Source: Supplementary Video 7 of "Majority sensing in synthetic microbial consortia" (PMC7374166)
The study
The authors engineer two E. coli strains that communicate by quorum-sensing molecules and ask how gene expression depends on the strain ratio. In the version filmed here, each strain makes a signal that represses signal production in the other strain and directly induces the other strain's fluorescent reporter, sfCFP (cyan strain) or sfYFP (yellow strain). Both reporters carry degradation tags.

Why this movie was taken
It is a replicate of the microfluidic experiment. Both strains were mixed equally and loaded into a cell-trapping chamber beside a media flow channel, in which the strain ratio can vary over time. Fresh LB with antibiotics and 2 mM xylose (to induce a signal-degrading enzyme) flows continuously, without IPTG or ribose. Single panel: phase contrast merged with cyan and yellow fluorescence, ×100 objective. Colour reports reporter expression, so a dark cell may belong to either strain. One frame every 6 min; printed clock 0 to 672 min; scale bar 50 µm.

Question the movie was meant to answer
How does each strain's fluorescence relate to the make-up of the trapped population over time?

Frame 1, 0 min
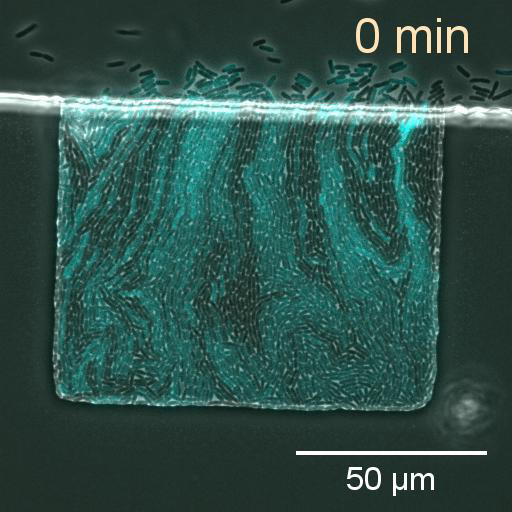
Two E. coli strains share this trap in a mutually repressive circuit: each secretes a quorum-sensing signal that shuts off the other's signal production and switches on the other's reporter. A cell's fluorescence therefore reports the signal it receives from its partner, and the identity of the cell itself only indirectly. Degradation tags and dilution by growth keep reporter levels close to current expression, while flowing medium and the xylose-induced enzyme remove signal, so signalling must be sustained. Growing cells push one another toward the open side and into the channel, so lineages can be lost and the strain ratio can drift. The experiment asks whether expression follows that drift.

At the start the trap is packed, and the circuit sits in a cyan-on state. sfCFP is expressed in more than half of the population, and no sfYFP is evident. The yellow strain's signal is therefore probably dominant, holding down the cyan strain's signal and leaving the yellow reporter uninduced. Most dark cells are then probably yellow-strain senders, though unlit cyan cells cannot be excluded. Lit and dark cells form long files toward the mouth, as expected of related cells carried outward by growth, but swirl together at the closed end, where the descendants of both groups could still persist.

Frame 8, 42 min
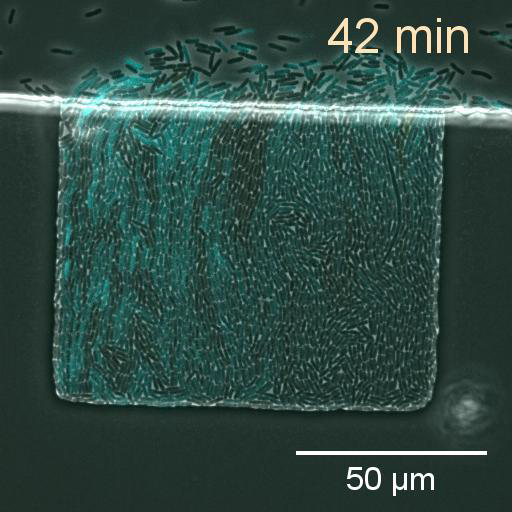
The cyan strain is taking over the side of the trap farther along the mouth, and there it loses the signal that induces its own reporter. Growth pushes the dark pockets near that wall, probably yellow-strain senders, out into the channel by about 36 min, and the central dark band also moves mouthward. Meanwhile sfCFP fades on that side from the opening minutes: it is halved at the closed end by about 24 min, whereas cells near the mouth hold their level until about 30 min and halve only by about 42 min. The dimming cells descend largely from lit ones, so darkness there no longer suggests yellow-strain identity. Degradation and dilution probably clear the tagged reporter once local signal falls.

On the opposite side, where lit and dark files remain intermixed, sfCFP stays brighter. This one-sidedness argues against photobleaching and suggests that signal acts over a limited range, perhaps because cells degrade it as it diffuses.

A thin streak of cells near the far wall, dark in the first minutes, becomes faintly sfYFP-positive by about 18 min and is carried to the mouth by 42 min, a possible first sign that cyan-strain signal production is being derepressed.

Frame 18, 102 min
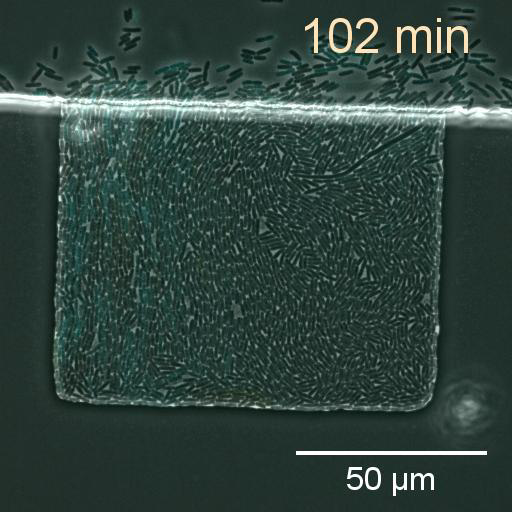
The cyan-on state is collapsing throughout the trap, and neither reporter is now strongly expressed. The central dark band, probably yellow-strain senders, is almost wholly pushed out by 54 min. sfCFP then retreats from the middle, and by about 72 min it is largely confined to the side where lit and dark files were mixed. It fades more slowly there, leaving only dim streaks at 102 min. That order fits a falling yellow-strain signal that lasts longest near the remaining senders, with tag-driven degradation and growth dilution clearing the old reporter.

Losing senders may not be the only cause: a cyan-strain majority released from repression would also shut down signal production in the surviving yellow cells. Faint sfYFP along the closed end and in scattered cells on the mixed side hints at this reversal, though it is near the detection limit. If it is real, the yellow strain persists as a minority where growth expels cells least readily.

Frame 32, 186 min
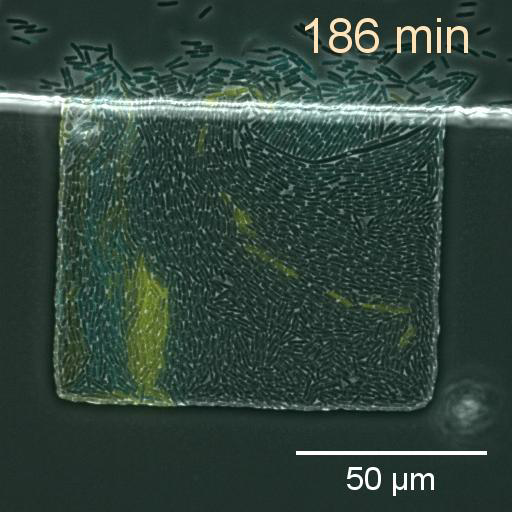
The circuit is switching to its opposite state: the dark majority is now almost certainly cyan strain, whose signal turns on sfYFP in the surviving yellow-strain cells. The faint sfYFP at the closed end was therefore real. That pocket brightens steadily from about 102 min, while its cells multiply and growth stretches them into a plume toward the mouth. A thin lineage running from the far corner through mid-trap reaches similar brightness only some 20-30 min later, by about 144-150 min, the far-corner cells slightly ahead. It then breaks apart as surrounding cells grow, with some members reaching the mouth. Deep cells switching before shallower ones would fit a signal that builds up first farthest from the flowing medium, though this is a guess.

Yellow cells bordering the dark majority shine brightest, whereas those along the mixed-side wall stay dim. Between these groups, weak sfCFP persists, so some yellow-strain signal probably remains there. A second faint sfCFP patch is visible by about 150 min near the mouth, behind a long filamentous cell, so the switch is not yet complete. Yet the dark cells on the pocket's other side stay unlit, suggesting that its bright cells are repressed, poor senders. sfYFP thus reports exposure to the majority's signal, so a bright strain can be a minority.

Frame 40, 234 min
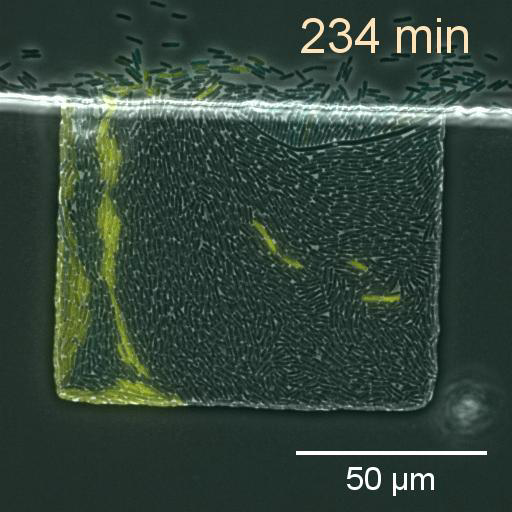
The mixed-side refuge of the cyan-on state collapses, leaving almost the whole trap in the cyan-strain-dominant state. Between the two yellow-strain groups, cyan-strain cells lose most of their sfCFP by about 204 to 216 min, with one cell at the wall still lit at 222 min. The dim yellow cells along the nearby wall then brighten strongly by 234 min. That order fits mutual repression tipping over: as yellow-strain signal falls, the neighbouring cyan cells are probably released to make their own signal, which induces sfYFP and further silences the yellow senders. Only the faint sfCFP patch near the mouth, behind the filamentous cell, remains at 234 min.

sfYFP intensity and yellow-strain abundance now part ways. Isolated mid-trap cells roughly double their sfYFP, yet fragments of this lineage drift outward and are lost. Growth stretches the bright plume to the mouth by about 210 min and sheds its members into the channel. The plume then thins, reduced by 234 min to a neck a few cells wide near its base. Yellow cells spread along the closed end hold the safest position, from which they could reseed the plume.

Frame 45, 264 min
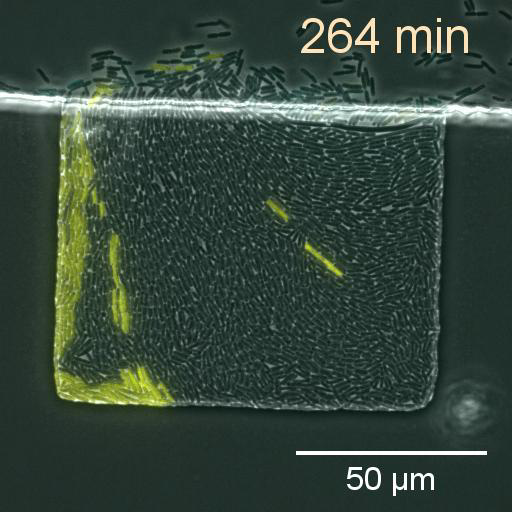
Growth is now removing yellow-strain lineages while the circuit settles more fully into its cyan-strain-dominant state. The faint sfCFP near the mouth fades away by about 258 min as the filamentous cell is pushed to the opening. The plume snaps at its neck by about 246 min. With little resupply from the closed-end cells, its fragments ride to the mouth and only a short file a few cells wide remains. One mid-trap pair speeds up as it nears the opening and is gone by 264 min, whereas the pair that started deeper has moved less. That is expected in a packed trap, where outward speed adds up the growth of all cells behind.

The yellow cells along the side wall brighten to match the others, which supports full exposure to the majority's signal, and they widen toward the mouth. Dark cells, presumably cyan strain, are now wedging between them and the corner pocket, so this band may soon lose its source too. Corner cells are little displaced, and some now point mouthward, perhaps beginning another plume. Even isolated mid-trap cells gain up to about 40% in sfYFP, so intensity per cell is rising, not merely holding, as lineages are lost, probably because the majority's signal is still building up.

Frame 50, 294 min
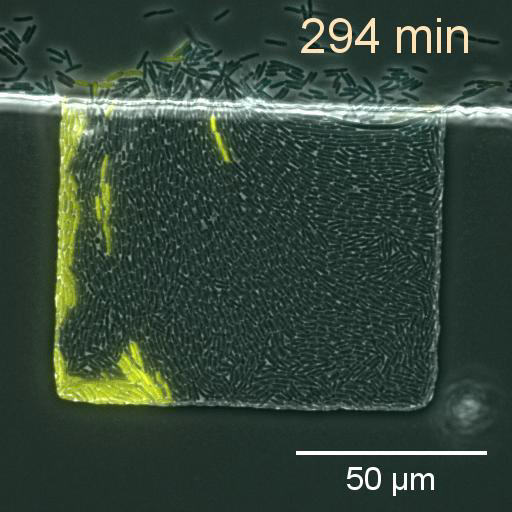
Growth keeps stripping yellow-strain lineages from the trap while the circuit holds its cyan-strain-dominant state. Of the two mid-trap lineages, the one nearer the opening leaves by 276 min. The deeper one accelerates from roughly 4 to 10 µm per 6 min and reaches the mouth by 294 min, again as expected if the growth of cells behind adds to its speed. The old plume's remnant sheds its front and shrinks to a few files.

The side-wall band reverses its earlier widening and thins to about half its width. Dark cells, presumably cyan strain, now occupy most of the space between it and the corner pocket, so it is probably cut off and living on its own divisions. Its base retreats more slowly than the nearby fragment, perhaps because of wall drag.

The corner cells push a tapering spike mouthward, supporting the guess of a second plume. Their position makes them the likely long-term reservoir. Survivors do more than persist: sfYFP per cell climbs by roughly another 20-30%, in isolated mid-trap cells as in the corner, even as yellow cells decline. Their exposure to the majority's signal is therefore probably still rising.

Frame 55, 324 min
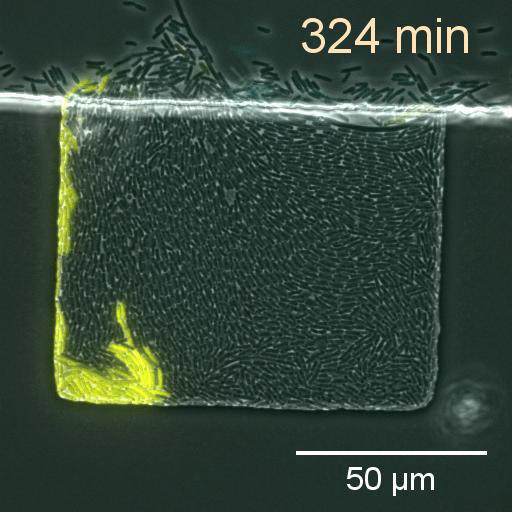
The circuit holds its cyan-strain-dominant state as growth flushes out the last mid-trap yellow-strain cells, confining the minority to the side wall and closed-end corner. The remaining mid-trap file leaves by 300 min. The old plume's rear accelerates from about 4 to 12 µm per 6 min before it exits by about 318 min, strengthening the case for cumulative growth flow.

Along the wall, the band's wide part keeps narrowing and retreating mouthward. Corner cells meanwhile send a thin file up the wall that nearly meets it. The earlier reading that the band was cut off was therefore probably too strong, and the corner may still feed it.

The corner's spike advances only about 10 µm, thinning to a narrow neck, while cells behind it bend toward the side wall, probably buckling as they divide against the closed end. sfYFP per cell rises by about another fifth although the yellow area shrinks to between 5% and 6% of the trap, and no sfCFP returns. The majority's signal thus still prevails, and brightness and abundance are now moving in opposite directions.

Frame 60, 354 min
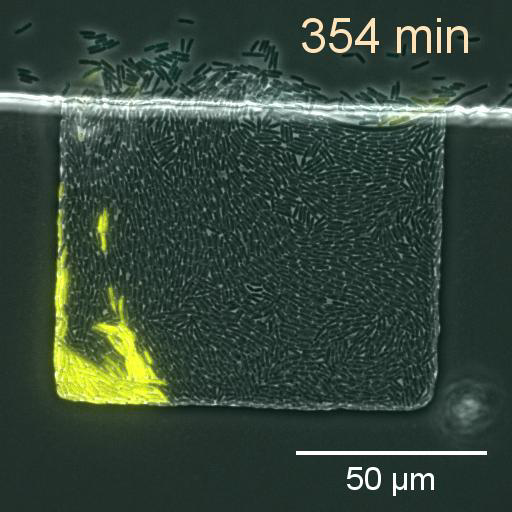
The corner reservoir is now the yellow strain's only lasting foothold and resupplies the trap, while the circuit holds its cyan-strain-dominant state. The old wall band is flushed out between about 342 and 354 min. Behind it, the corner's file advances along the wall and its thick base lengthens mouthward, which supports the idea that the corner feeds the wall lineage.

The corner's spike travels about 3 µm per 6 min until 342 min, then its neck parts by 348 min. The freed group speeds up to about 8 µm per 6 min, again fitting cumulative growth flow. Behind it, the corner pushes out two new short files, so it sheds lineages repeatedly while its footing along the closed end barely changes.

Dark cells, presumably cyan strain, persist in the cleft between the wall and spike cells. They show no sfCFP even with bright cells on both sides, strengthening the view that these yellow cells are repressed, poor senders. sfYFP per cell gains nearly another fifth, bringing it to about three times its level at 186 min. Such a slow climb, over many generations for a tagged reporter, probably means that its rate of synthesis kept rising.

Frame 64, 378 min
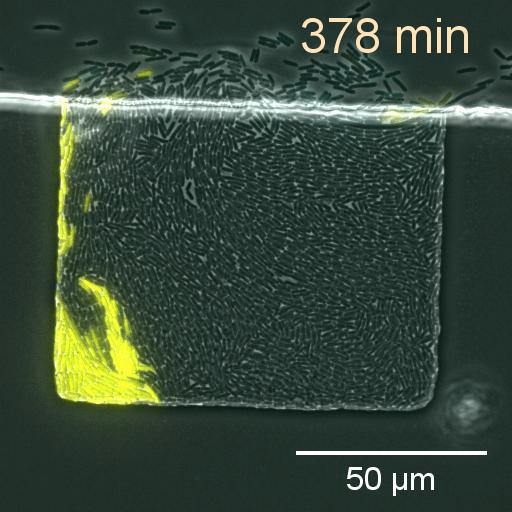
The system holds its cyan-strain-dominant state: no sfCFP returns in the trap, and sfYFP in the surviving yellow cells, after its long climb, now levels off, as if induction were approaching its maximum, although some cells also near the display's limit. What changes is the yellow strain's connection to its reservoir. Dark cells from the cleft, presumably cyan strain, reach the side wall by about 366 min and cut the wall file off from the corner, so the resupply inferred earlier has now ended. The detached file still spans much of the wall and reaches the mouth by 378 min, while its base retreats at roughly 6 µm per 6 min; its own divisions probably lengthen it.

The spike freed earlier accelerates from about 10 to 16 µm per 6 min and leaves by 372 min. The corner's short files detach by 360 min and break up, leaving one small remnant. A thicker corner spike then extends, its tip speeding up from almost still to nearly 5 µm per 6 min. Corner cells also lose a little ground along the closed end, so this reservoir, though persistent, is not completely secure.

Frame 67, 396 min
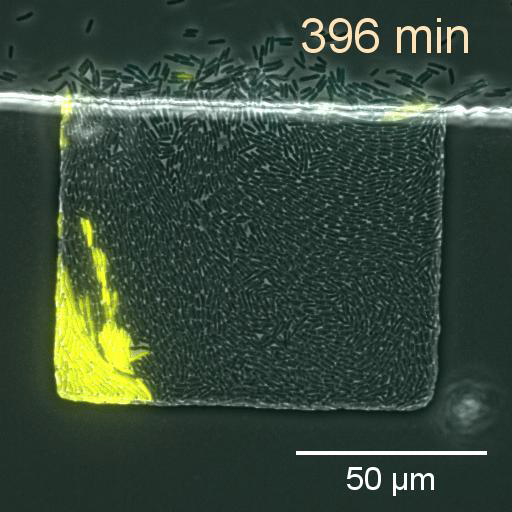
The corner reservoir is re-exporting yellow-strain cells while the lineages it lost are flushed out, and the circuit stays in its cyan-strain-dominant state. The detached wall file's base speeds up from about 7 to 11 µm per 6 min, leaving only a short remnant at the mouth by 396 min, and a small group beside it exits by about 390 min. Behind them, corner cells widen their hold up the side wall, with a faint, thin streak ahead, so the cut seen earlier removed one file without ending resupply along the wall.

The corner's spike swings from pointing toward the wall to pointing mouthward as it thins and starts to separate behind its leading cells. Its tip advances steadily at about 5 µm per 6 min. The lack of acceleration may reflect this straightening or drag near the wall.

The corner cells lose about another 2 µm along the closed end, yet sfYFP stays bright and cleft cells show no sfCFP, so the majority's signal still prevails.

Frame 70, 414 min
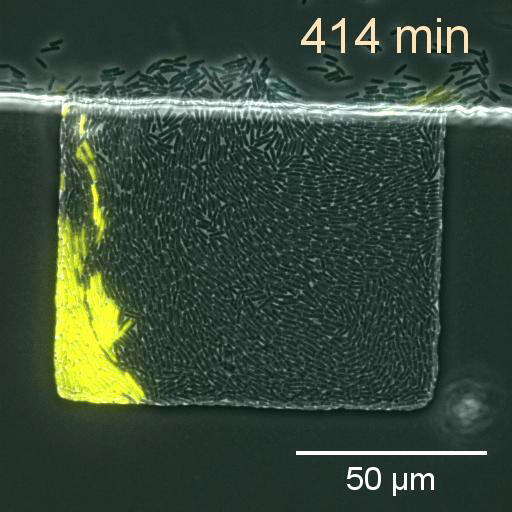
The corner reservoir is exporting yellow-strain cells along two routes, while the circuit remains in its cyan-strain-dominant state. The spike parts from its base by about 408 min. Its leading cells speed up from about 5 to 9 and then 15 µm per 6 min and reach the mouth by about 414 min, while the rear of the freed file follows at only about 5 to 8 µm. Cells nearer the opening thus move faster, stretching the file apart, as cumulative growth flow predicts. The earlier steady advance was probably a passing effect of the spike's swing.

The old wall file is essentially gone by 402 min. Its successor advances about 4 µm per 6 min, still joined to the corner, and a new blunt spike follows from the thick group beside it. Dark cells, presumably cyan strain, in the cleft are squeezed to a narrow seam at its base and still show no sfCFP.

The corner loses another 2 µm or so along the closed end, so its longer reach mouthward does not mean a firmer foothold.

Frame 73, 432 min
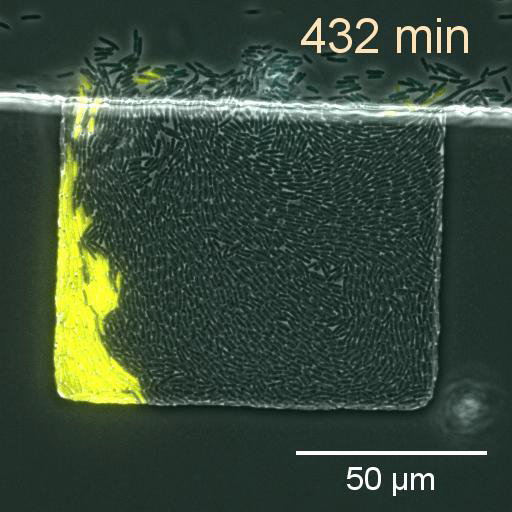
The corner reservoir now feeds the yellow strain mainly along the side wall, where its successor file becomes a thicker, unbroken band, while the circuit stays in the cyan-strain-dominant state. The band's front speeds up from about 4 to 7-9 µm per 6 min. Its leading cells then split off and reach the mouth by 432 min, just as the rear of the older freed file does after accelerating from about 5 to 14 µm. Both again fit cumulative growth flow.

The blunt spike advances at about 5, then 8 µm per 6 min, until dark cells, presumably cyan strain, wedge in behind its tip. The thick group behind has retreated about 7 µm from the corner, and dark cells undercut its base, so it is probably becoming an island without resupply. Its outward-pointing cells rotate to lie along the flow.

The corner's edge along the closed end holds steady, so its recent losses were not a continuous retreat. Survivors stay brightly sfYFP-positive and adjacent dark cells show no sfCFP, even as yellow cells fill more of the wall.

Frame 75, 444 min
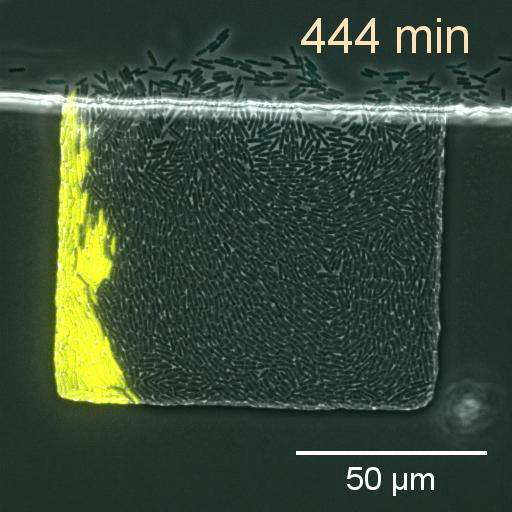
The yellow strain now holds the side wall from corner to mouth, but its foothold along the closed end shrinks. The wall band reaches the mouth as a thin file by 438 min, and by 444 min it is several cells wide there. This widening owes much to the freed tip of the blunt spike, which speeds up from about 6 to roughly 13 µm per 6 min and joins the band's flank, again fitting cumulative growth flow.

The thick group behind stretches: its front moves about 5-6 µm per 6 min and its rear 3-4 µm. Dark cells, presumably cyan strain, undercut its base further, supporting the island prediction, although it still abuts the wall band. The corner loses another 2 µm or so along the closed end as its edge steepens, so its earlier steadiness was only a pause.

Near the mouth, dark cells become looser and less aligned, probably because packing pressure falls there. Inside the trap, sfYFP stays bright and no sfCFP returns, so greater yellow-strain coverage has still not reversed the circuit.

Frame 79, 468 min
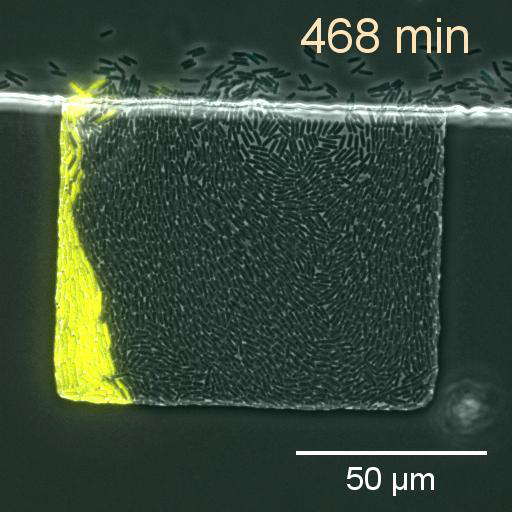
Growth flushes most of the thick outer group from the trap, but the corner reservoir keeps an unbroken yellow-strain band along the side wall. The group's widest part speeds up from about 6 to 10 µm per 6 min between 444 and 462 min, and most of it leaves by 468 min, again fitting cumulative growth flow. Its rear trails more slowly, so the band stretches into a neck about 5 µm wide. The island prediction was only half right: the group lost its base but stayed beside the wall band until it left.

Behind the neck, corner cells push a broad shoulder mouthward, so the wall may widen again. Their edge along the closed end loses only about 1 µm.

A few dark cells, probably cyan strain, are enclosed by bright cells and carried out without sfCFP. Such close contact failing to induce the reporter further supports repressed signal production in the yellow strain, and the cyan-strain-dominant state persists.

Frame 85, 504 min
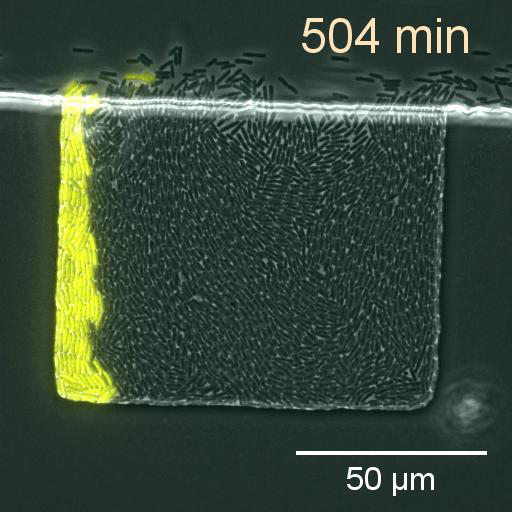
The corner reservoir refills the side wall, but at the expense of its own foothold, while the circuit stays in the cyan-strain-dominant state. The broad shoulder travels mouthward, speeding up from roughly 3 to 9 µm per 6 min as cumulative growth flow predicts, and the outer band thickens from about 5 to 8 µm, bearing out the widening expected earlier. Its base thins from about 14 to 9 µm, so the yellow strain still fills only about a tenth of the trap: its cells have mostly moved toward the exit.

The corner loses about 4 µm along the closed end, mostly after 486 min. From then, fanned-out dark cells, presumably cyan strain, also wedge into the band's base, and their cleft drifts mouthward at about 3 µm per 6 min. Dividing cyan cells probably push in from the side, leaving fewer yellow cells to replace those flushed out. Survivors remain strongly sfYFP-positive and the wedge shows no sfCFP, so the majority's signal still prevails.

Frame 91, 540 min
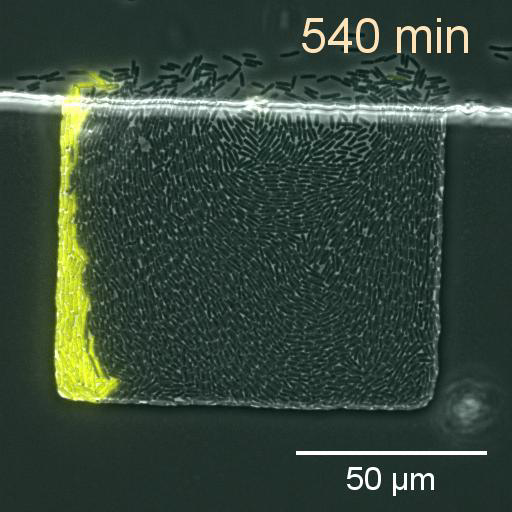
The yellow strain loses ground along the side wall as the corner fails to replace cells as fast as growth expels them, while the circuit holds its cyan-strain-dominant state. The wedge of dark cells, presumably cyan strain, rides mouthward, speeding up from about 3-4 µm to 8 µm per 6 min, again as cumulative growth flow predicts. The indentation it leaves becomes a neck only about 3-4 µm wide near the mouth by 540 min, supporting the idea that this intrusion limits resupply. Yellow cells now fill roughly 7% of the trap, down from about 10%.

The reservoir persists, however. The band stays joined to the corner and about 9 µm thick nearer its base, where a thin flank file now points mouthward and could widen it again. The corner's outer tip lifts off the closed end, costing about 1-2 µm of foothold.

Survivors keep strong sfYFP despite their decline, dimming by no more than about a tenth, and neighbouring dark cells show no sfCFP, so reporter intensity per cell still follows the majority's signal rather than the yellow strain's abundance.

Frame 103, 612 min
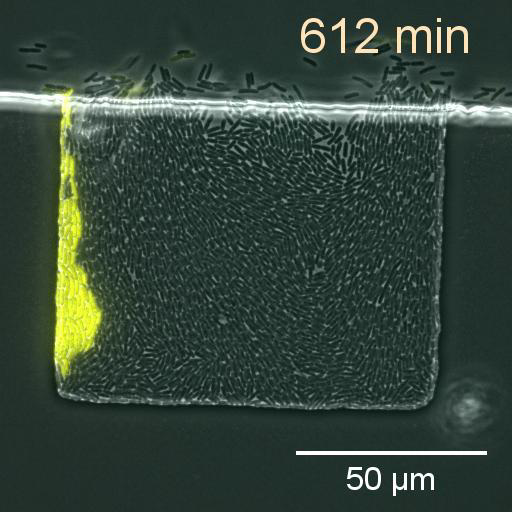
The yellow strain loses its corner reservoir, while the circuit stays in the cyan-strain-dominant state. Dark cells, presumably cyan strain, push along the closed end and shrink the foothold steadily. By 588 min only a narrow base remains, with disordered dark cells beside it. By 600 min they are undercutting the corner, and by 612 min they fill it, leaving the last yellow cells tapering against the side wall about 6 µm away. Lateral growth probably drove this displacement, so the corner was a slow exit rather than the lasting refuge suggested earlier.

The displaced cells form a bulge moving mouthward, from about 1 to 2-2.5 µm per 6 min. Ahead of it the band thins to a file 2-3 µm wide at the mouth and carries a few trapped dark cells, without sfCFP, outward at 5-6 µm.

Yellow cells now fill roughly 5% of the trap yet keep strong sfYFP, so the majority's signal persists. With growth now behind them, they will probably be flushed out.

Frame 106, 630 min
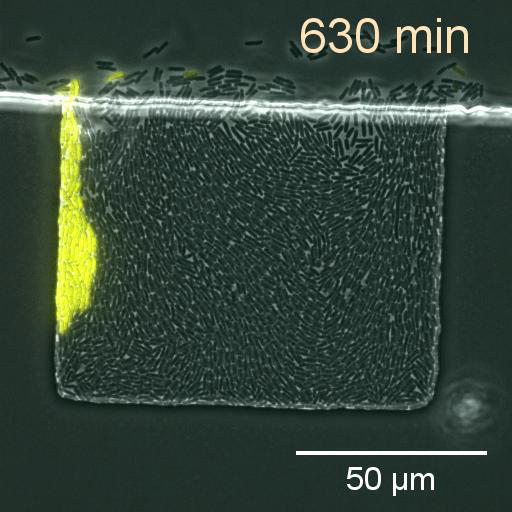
The yellow strain is now being flushed out along the side wall, as expected once its corner reservoir was lost, while the circuit stays in the cyan-strain-dominant state. Dark cells, presumably cyan strain, multiply in the corner and widen their hold on the wall behind the yellow cells from about 6 to 17 µm. The yellow group's rear accelerates from about 3 to 4.5 µm per 6 min, probably as more cells grow behind it.

Its leading shoulder advances faster, about 17 µm over the interval, so the bulge stretches and thins from about 12 to 10 µm. It also feeds the outer file, which thickens to about 5 µm near the mouth, while the enclosed dark cells ride out at about 8 µm per 6 min without sfCFP.

Yellow cells still fill about 5% of the trap, so their own growth probably nearly offsets export for now. Strong sfYFP throughout shows that they still receive the majority's signal.

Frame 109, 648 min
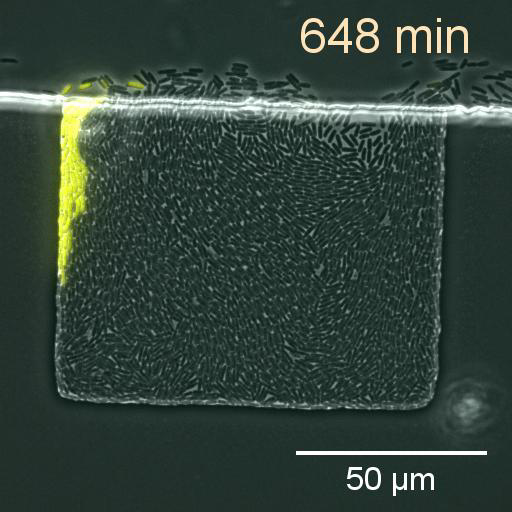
The yellow strain is now losing cells faster than its remaining members replace them, so the near-balance of the last interval was short-lived: its share of the trap falls from about 5% to 3%, while the circuit stays in the cyan-strain-dominant state. The bulge's front reaches the mouth by about 642 min, briefly thickening the outer file to roughly 7 µm before its leading cells spill into the channel and the file thins again. The remaining bulge narrows from about 10 to 7 µm.

Dark cells, presumably cyan strain, extend their hold on the wall behind the yellow group from about 17 to 30 µm. The group's wall-side rear speeds up from about 4 to 6 µm per 6 min, but its flank travels roughly twice as far, leaving a tapering tail one or two cells wide. This shear supports wall drag acting against cumulative growth flow. Even the tail remains strongly sfYFP-positive and neighbouring dark cells show no sfCFP, so the dwindling minority still receives the majority's signal.

